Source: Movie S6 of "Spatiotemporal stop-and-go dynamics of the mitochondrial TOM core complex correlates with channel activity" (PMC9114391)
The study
The authors place purified pore proteins in an artificial lipid bilayer between a water droplet and a thin agarose hydrogel. They follow each pore's position and ion flux by light, without electrodes or an applied voltage, to ask how sideways movement in the membrane and channel activity relate.

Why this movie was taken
It shows a comparison protein, OmpF, purified from E. coli. OmpF is a three-pore β-barrel protein almost entirely embedded in the bilayer. There are no cells. Calcium flows through a pore and lights up the dye Fluo-8 close to the membrane, so a spot marks a pore and its brightness reports calcium flux. The protein itself is not labelled. Left: TIRF image (488 nm laser), with green boxes around tracked spots. Right: their tracked positions, drawn in green. Recorded at about 47.5 frames per second; the printed clock runs from 00:00 to 30:00 s, apparently seconds and hundredths. Scale bar 10 µm.

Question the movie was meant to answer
How do the position and brightness of individual OmpF spots behave over time?

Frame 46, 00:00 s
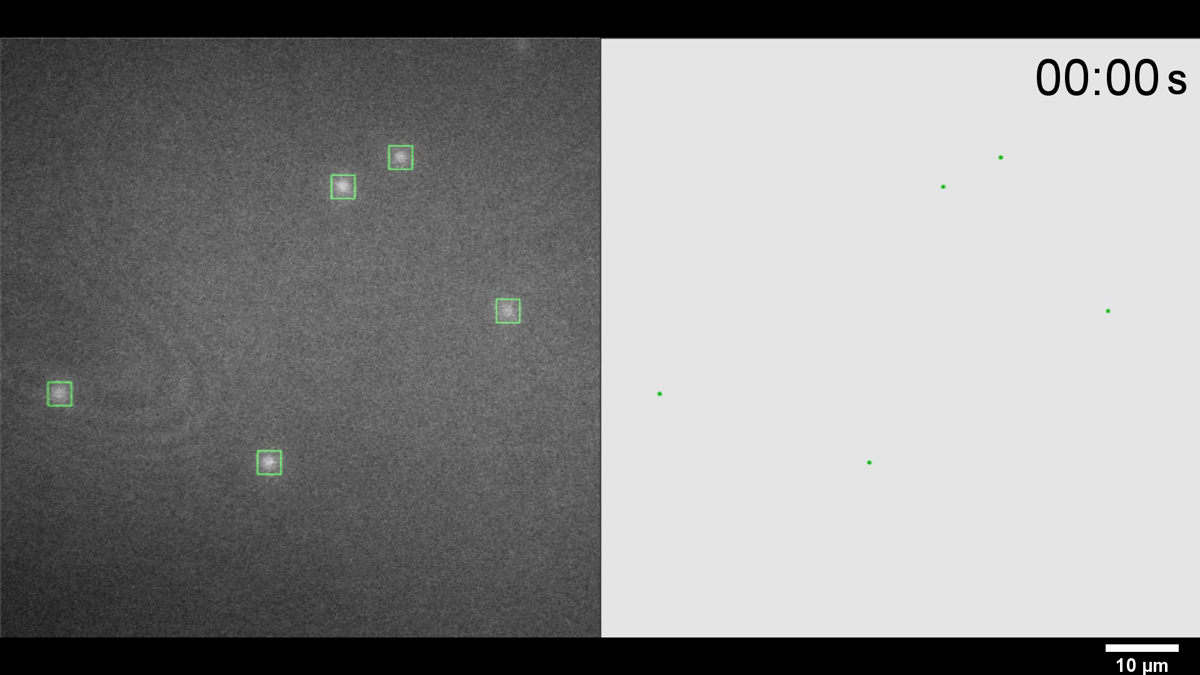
Five OmpF pores appear to be open and passing calcium across the artificial bilayer, each marked by a boxed Fluo-8 spot. OmpF is a trimer of β-barrels, each with its own water-filled channel; porins of this kind are traditionally seen as mostly open, and OmpF closures are usually provoked by high voltage [PMC6386941]. With no applied voltage, calcium should run down its concentration gradient to the dye side, where Fluo-8 binds it and fluoresces in the thin TIRF layer. Each spot is therefore a small plume of calcium-bound dye, roughly 2 µm wide, far larger than the nanometre-scale trimer at its source.

The lipids are fluid, so a trimer lying almost wholly within the bilayer, with little to catch on the agarose below, should diffuse sideways. The experiment asks whether its flux stays constant as it moves, or changes when it slows or stops.

The pores are sparse, the closest pair about 9 µm apart, so each can be followed separately. Above their local background, the left-hand, lowest and upper-inner plumes are about equally bright, the upper one some 15% weaker and the right-hand one nearly 30% weaker. Uneven illumination could do this; one frame cannot establish different conductances. A faint, untracked glow at the upper edge may be another pore. Motion and gating cannot yet be judged: the tracked positions are still single points.

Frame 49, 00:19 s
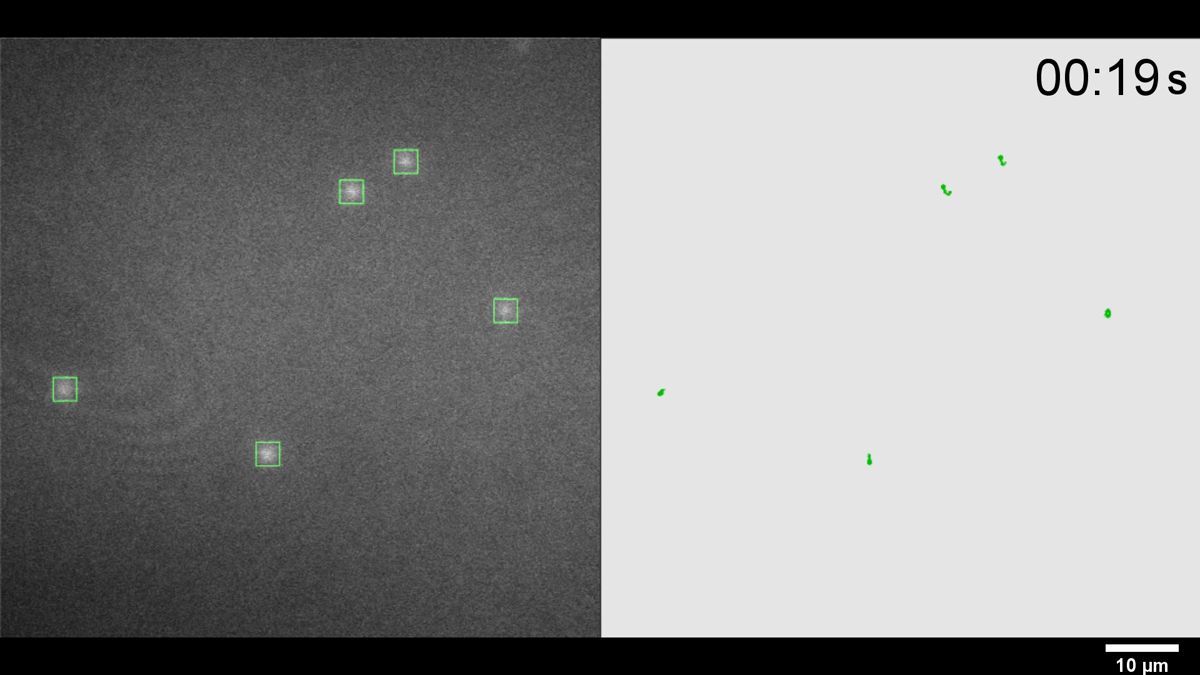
The OmpF pores diffuse sideways while still passing calcium. In 0.32 s (the printed clock counts sixtieths of a second), four of the five move roughly 0.9 to 1.3 µm. The right-hand one first shifts by nearly as much, then turns back and ends close to its start. They head in different directions, which argues against drift of the whole membrane or stage and fits thermal wandering in fluid lipid. From five short tracks, the diffusion coefficient is very roughly 0.8 µm²/s, plausible for a small β-barrel trimer meeting little drag from the hydrogel.

Each Fluo-8 spot travels with its pore and leaves no glowing trail, so calcium-bound dye probably disperses quickly and the signal reports flux at the pore's current position. No spot dims beyond the frame-to-frame noise, so moving does not visibly close the channels. None has yet stopped for long, so flux in an arrested pore remains untested.

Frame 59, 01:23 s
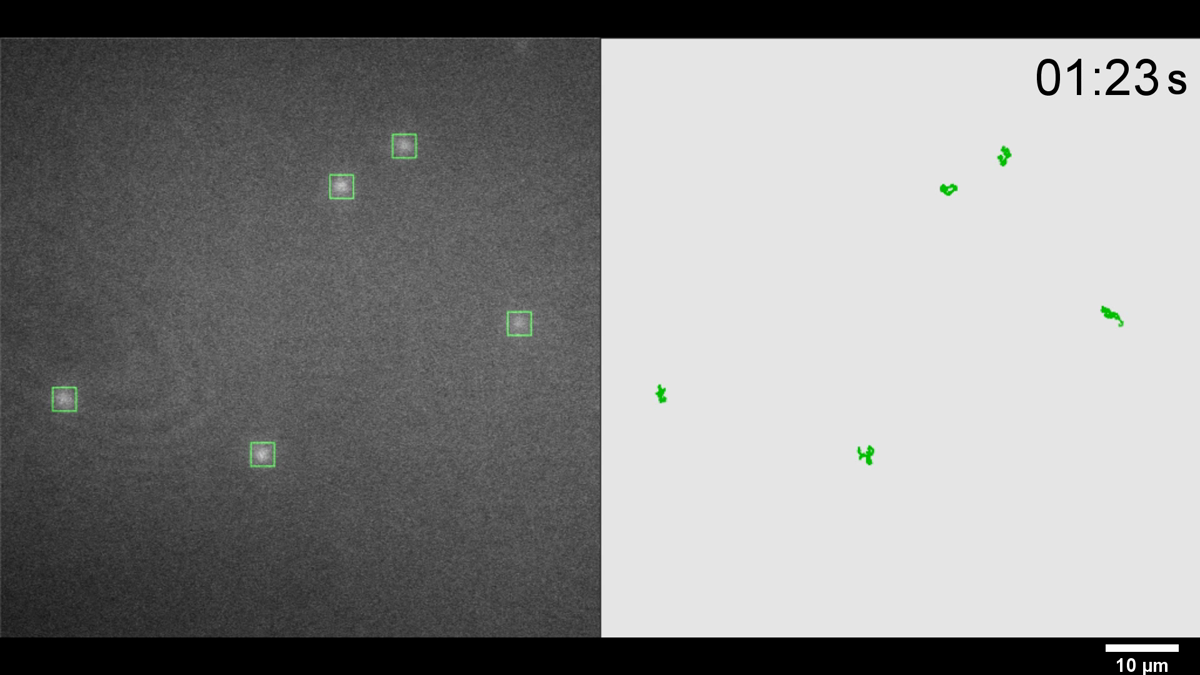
The five OmpF trimers keep diffusing independently and remain open, with no sign of being caught by the hydrogel. Over this 1.07 s their net displacements run from about 0.7 to 2.6 µm. The mean square displacement of about 3.3 µm² gives a diffusion coefficient near 0.8 µm²/s, in line with the earlier rough estimate.

The paths look like random walks. The lowest pore wanders over about 2 µm but partly retraces its route, ending near where it began, whereas the right-hand pore dithers until about 0.6 s and then moves outward. The upper pair separates from about 8.6 to 10 µm, so those trimers do not move as a coupled pair.

Four Fluo-8 plumes stay nearly level, but the right-hand one fades smoothly by about a fifth as its trimer moves outward. The loss accompanies travel and is smaller than the one third expected if one of three equal channels shut, so a change in illumination with position is the likelier reading; one outward trip cannot prove it. The others give no evidence of stepwise gating.

The faint untracked glow at the upper edge has not moved, so it is unlikely to be a freely diffusing pore; a fixed source or stuck pore fits better.

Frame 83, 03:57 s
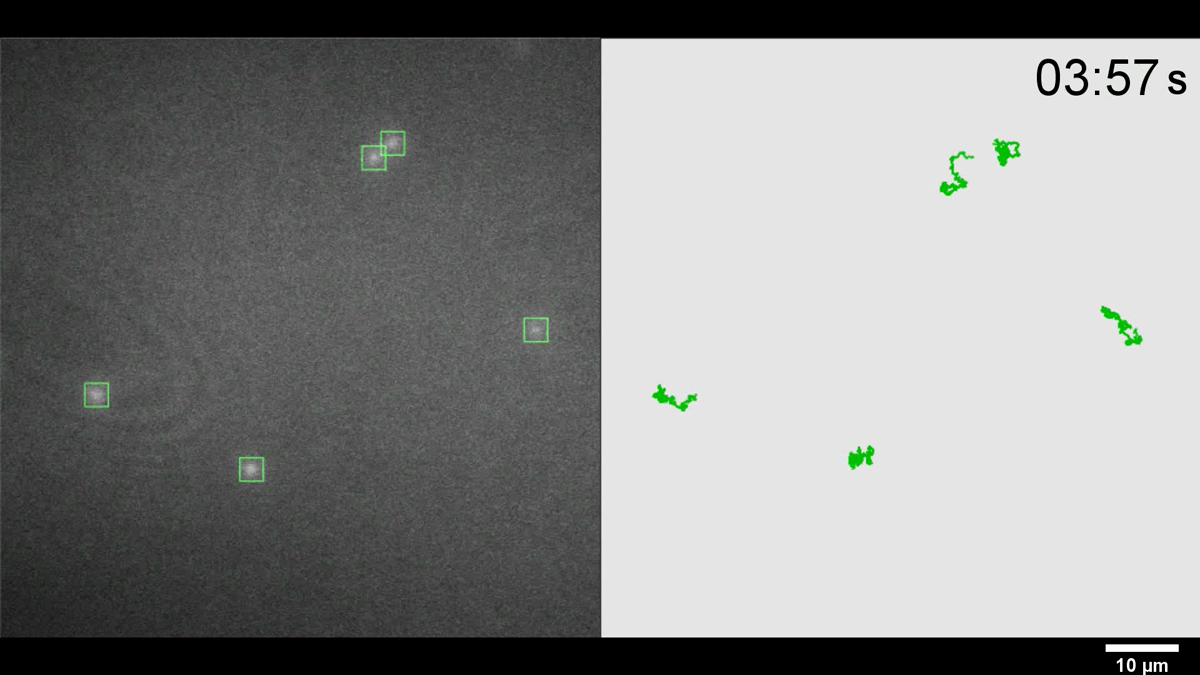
The OmpF trimers keep diffusing, and two happen to approach each other while both still pass calcium. The upper pair goes from about 10 µm apart to 6.4 µm, parts again to roughly 9.4 µm, then closes to 3.3 µm in about the last second as both move. That reversal fits chance encounter better than steady attraction, and their Fluo-8 plumes remain separate, so the trimers have not visibly joined.

Net displacements over these 2.56 s run from about 1.7 to 6 µm. They imply about 1.4 µm²/s, compatible with the earlier estimates given only five tracks. The left-hand pore lingers until about 2.3 s, then travels several micrometres. The lowest wanders within a small patch, yet keeps shifting, so it is not clearly trapped.

No pore shows an abrupt step in Fluo-8 brightness. The plume of the lower member of the pair weakens gradually, by about 15%, while it makes its 6 µm journey, and the right-hand plume fades slightly further on its outer ground. Both changes go with new positions, so they more likely reflect uneven illumination than gating. Lingering brings no loss of flux, although true arrest remains untested.

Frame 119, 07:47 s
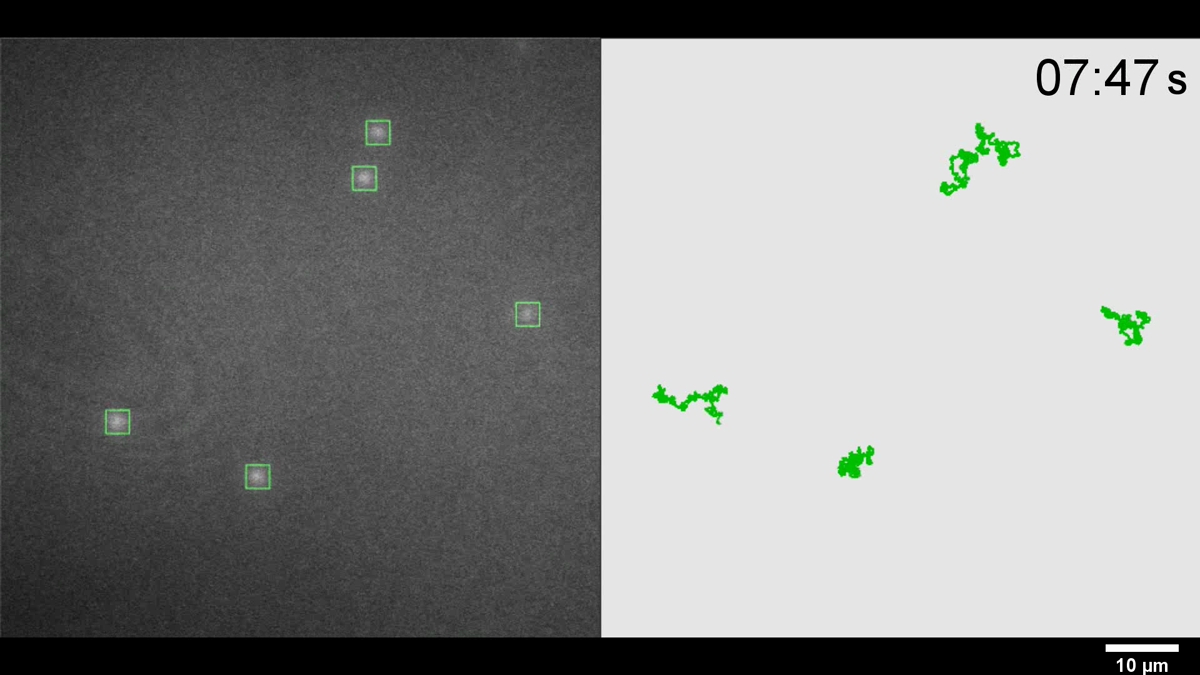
The two OmpF trimers that met stay near each other for about 3 s but do not bind, and both keep passing calcium. They remain roughly 3 µm apart, never closer than about 2.5 µm in the frames shown, until about 6.9 s, then separate to about 6.6 µm. While close, the line joining them swings through about 90° and their Fluo-8 plumes stay distinct, so a rigid dimer is excluded. The long stay is probably chance: at this diffusion rate roughly one such encounter in five would last as long. A weak, brief attraction cannot be ruled out from one case. The plumes overlap at their edges, but each keeps nearly the same strength, giving no sign that one pore disturbs its neighbour's flux.

Elsewhere, the left-hand trimer moves inward until about 5 s, then turns away, ending nearly 5 µm from where it began this interval. The lowest still covers only a patch 4 to 5 µm across, but shifts by up to 2 µm in under half a second, so it is not anchored. The five tracks give about 0.6 µm²/s, within the scatter of earlier estimates. Flux again shows no lasting step with motion or lingering.

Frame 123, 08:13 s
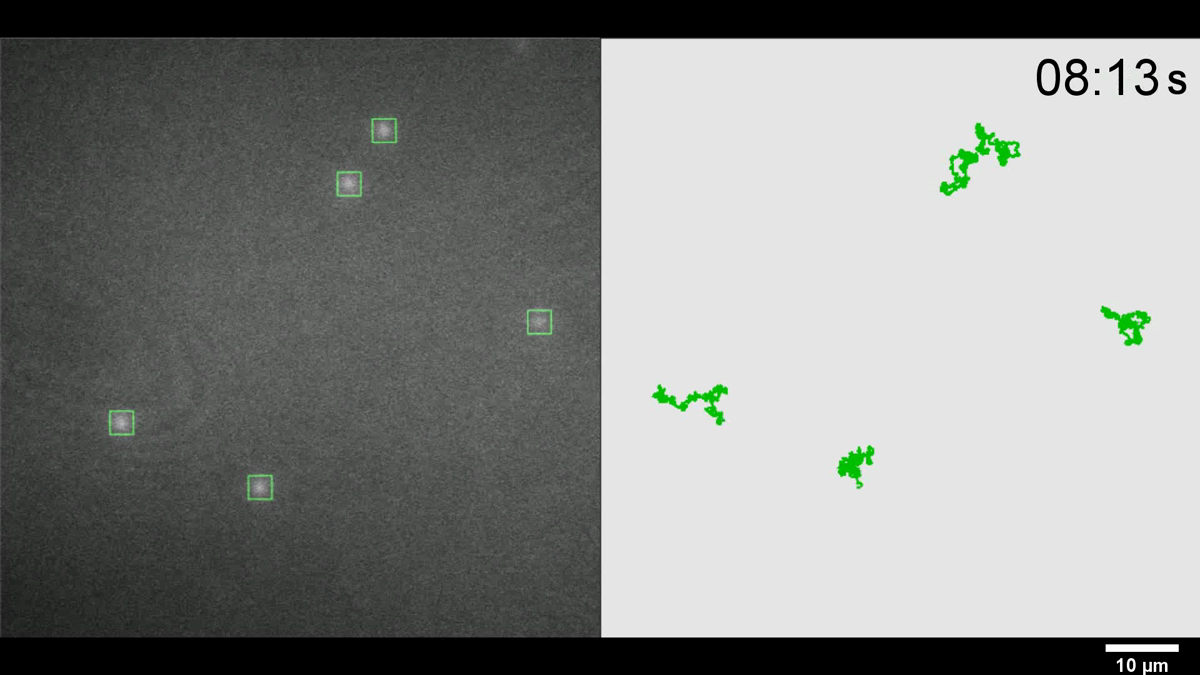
The OmpF trimers that met earlier are now diffusing apart while both pass calcium. Their separation grows from about 6.6 to 8.9 µm in 0.43 s, mainly because the lower one moves inward and away by about 2.3 µm. This supports a chance encounter over lasting binding. The lowest pore shifts about 1.5 µm beyond its earlier patch, which further weakens any idea of anchoring or a tight corral. The right-hand pore travels about 2 µm outward, mostly after clock 08:00, while the left-hand one nets only 0.6 µm.

None of the Fluo-8 plumes changes beyond its flicker, even at the pores that travelled farthest, so flux again appears indifferent to mobility. The five displacements give about 1.5 µm²/s, a figure with wide scatter because the interval is so short; it does not by itself mean that the lipid has become more fluid.

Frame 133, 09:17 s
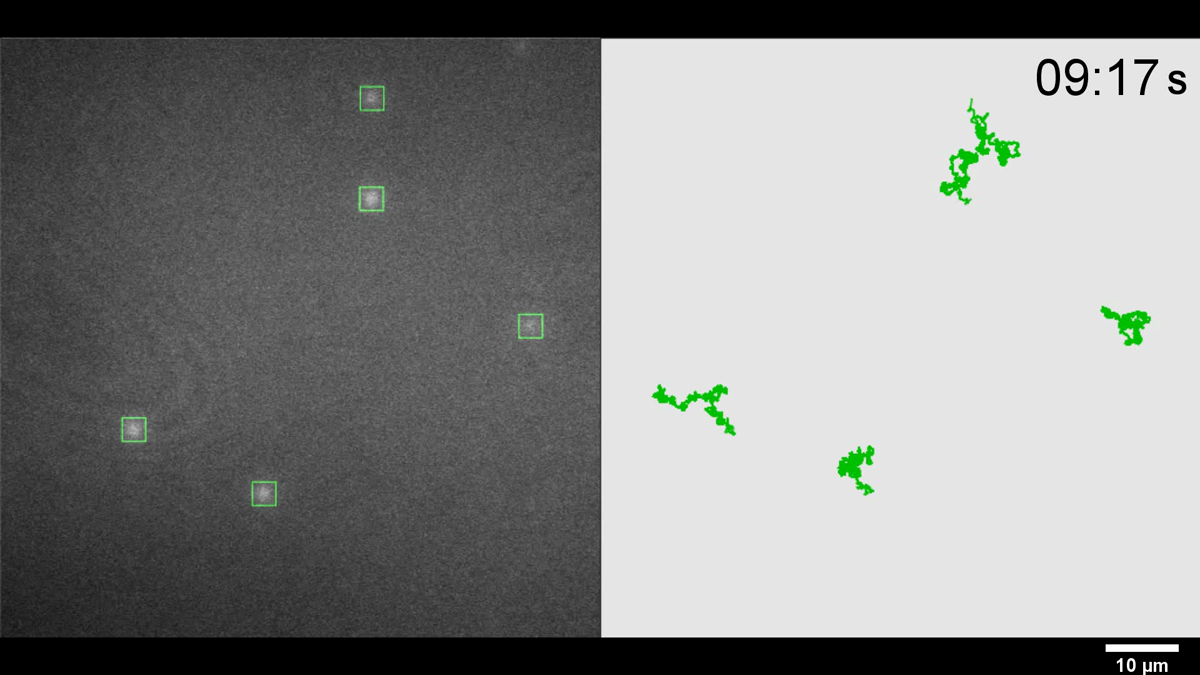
The two OmpF trimers that once met are diffusing well apart, and both remain open. Their separation grows from about 8.9 to nearly 14 µm: the upper pore moves outward by about 4.7 µm, mostly in an early and a late burst, while its former neighbour works inward by 3.7 µm. This leaves little support for lasting attraction. The other three net only about 1 to 2 µm, still within the spread expected of random walks.

The upper pore's Fluo-8 plume falls by about a sixth, mostly within some 0.3 s around 9.0 s, as it runs into the darker margin, while its neighbour's gains only a few per cent. The fall is too small for the loss of one of three equal channels, which should remove about a third [PMC6386941], and it comes during travel, not arrest. Uneven illumination probably explains it, although a small real change of flux cannot be excluded.

The tracks give roughly 2 µm²/s over 1.07 s, driven by the two fast movers.

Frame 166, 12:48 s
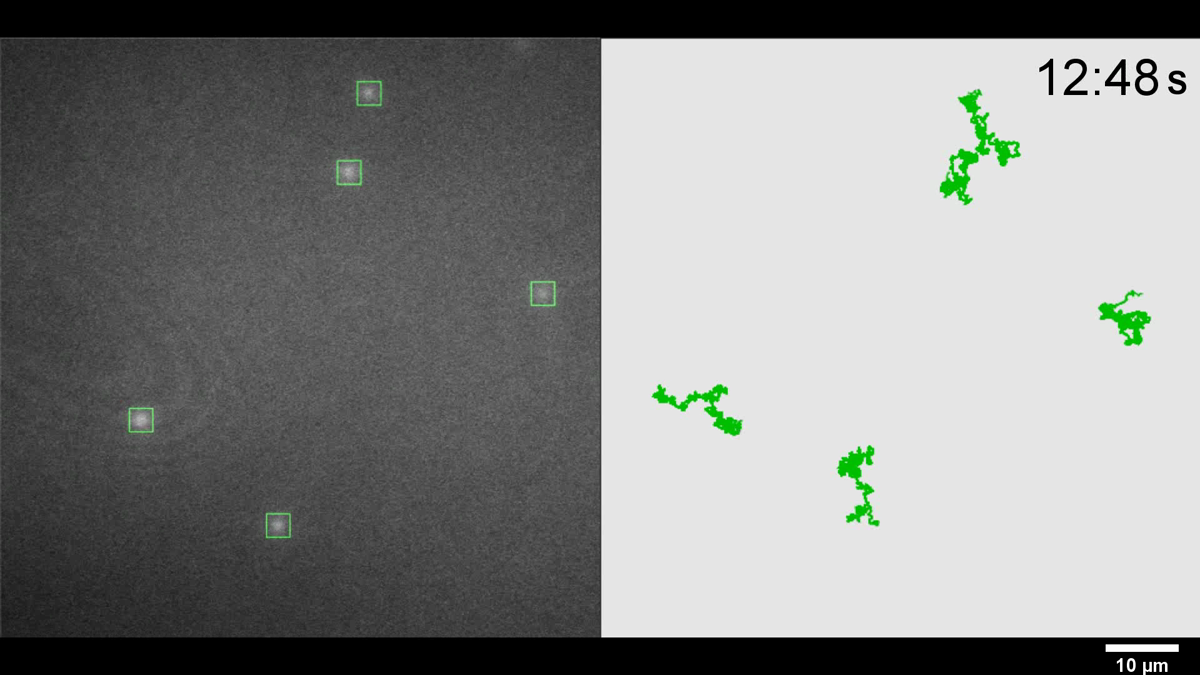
The OmpF trimers keep diffusing while open, and two now linger without losing their calcium flux. Over about 3.5 s, the upper and left-hand pores shift by less than about 2 µm, building dense knots at the ends of their tracks, yet their Fluo-8 plumes persist with no abrupt drop. Both still jitter, so this is probably chance lingering rather than hydrogel capture; true arrest remains untested.

The other three each net nearly 5 µm. The lowest pore leaves its old patch in an early move and a late one, ending the case for a fixed corral there. The right-hand trimer drifts inward until about 11 s, then reverses by some 6 µm. Its plume strengthens by about a quarter on the way in and loses the same on the way out, much of it within half a second near 12 s. Because it rises and falls along with the trimer's place in the field, position-dependent illumination explains it better than channels opening and closing, even though the background there hardly changes. The former pair fluctuates between about 10 and 14 µm apart, showing no sustained attraction.

The tracks give about 1 µm²/s.

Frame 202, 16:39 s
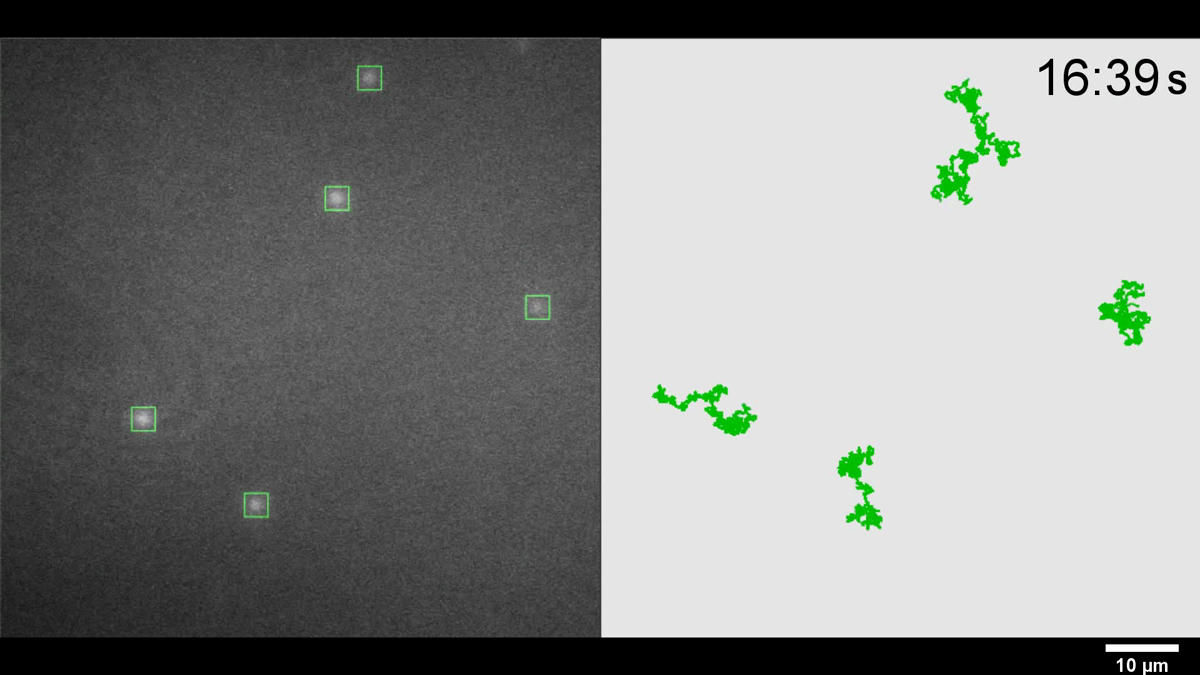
The upper OmpF trimer, which had lingered, is moving freely again and still passes calcium, so it had not been caught by the hydrogel. It stays local until about 14.0 s, darts some 3 µm sideways within half a second, then works back and outward by about 4 µm, netting only 2.1 µm. Its former neighbour moves the other way, widening the pair from about 11 to 17 µm, as expected of independent walks. The left-hand trimer nets only about 0.4 µm, but makes an excursion of roughly 2 µm and returns, so it too is not anchored.

The right-hand trimer wanders inward by up to 3.5 µm and then swings back. Its Fluo-8 plume is somewhat stronger inward and weaker after the return, while the neighbour's brightens by about a tenth toward the centre. A reversible dependence on position favours uneven illumination over gating. No plume shows a lasting abrupt step.

The lowest trimer jitters within a new patch, netting about 4 µm. The five tracks give roughly 0.5 µm²/s, the low end of earlier estimates but within the scatter for so few walks.

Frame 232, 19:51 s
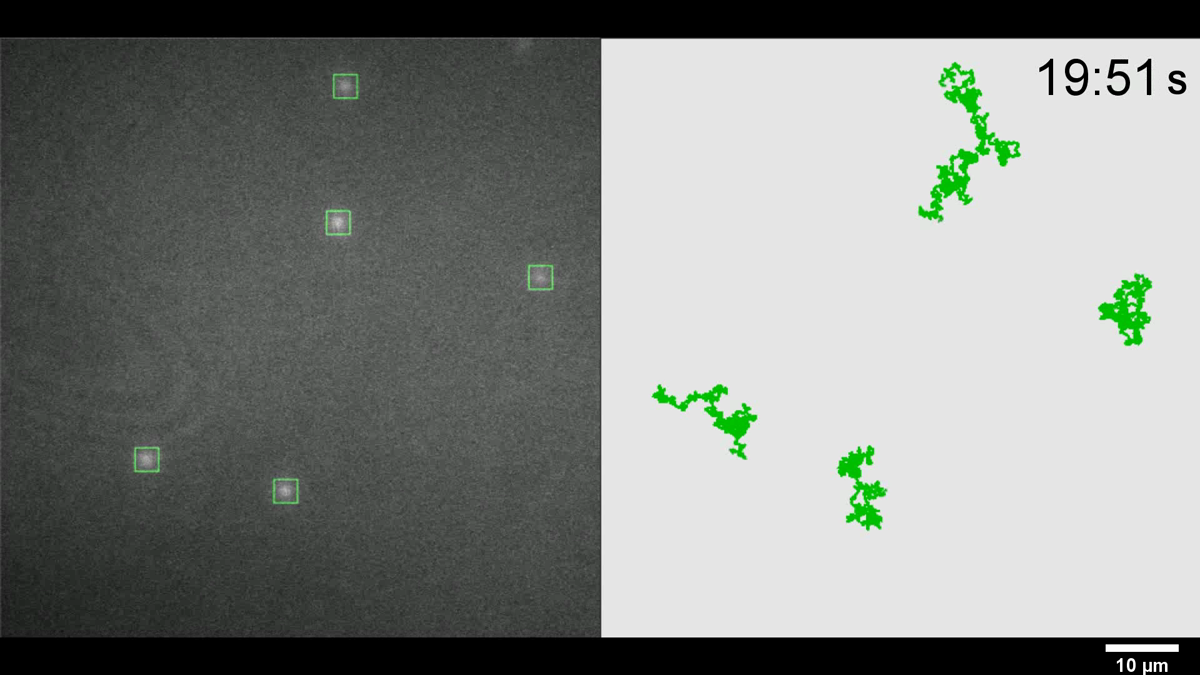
The left-hand OmpF trimer, after lingering near one place for several seconds, diffuses away while still passing calcium, so the hydrogel had not trapped it. It stays local until about 18.2 s, then moves roughly 4 µm toward the lower margin. Its Fluo-8 plume weakens by about a tenth as it travels, largely in step with the darker background there, so illumination is the likely cause. Shutting one of its three channels should remove about a third at once [PMC6386941], which is not seen. The dimming also comes with movement, the opposite of what would be expected if stopping closed the pore.

The other trimers net about 3 to 4.5 µm in different directions. The upper one curls back after its outward excursion, and its former neighbour ends nearly 19 µm away, with its plume still strong. The right-hand trimer shifts mainly between 17.2 and 18.2 s, yet remains within its old territory, as a random walk can without a corral.

The tracks give about 1.4 µm²/s, so the slower previous interval was probably sampling scatter, not progressive immobilisation.

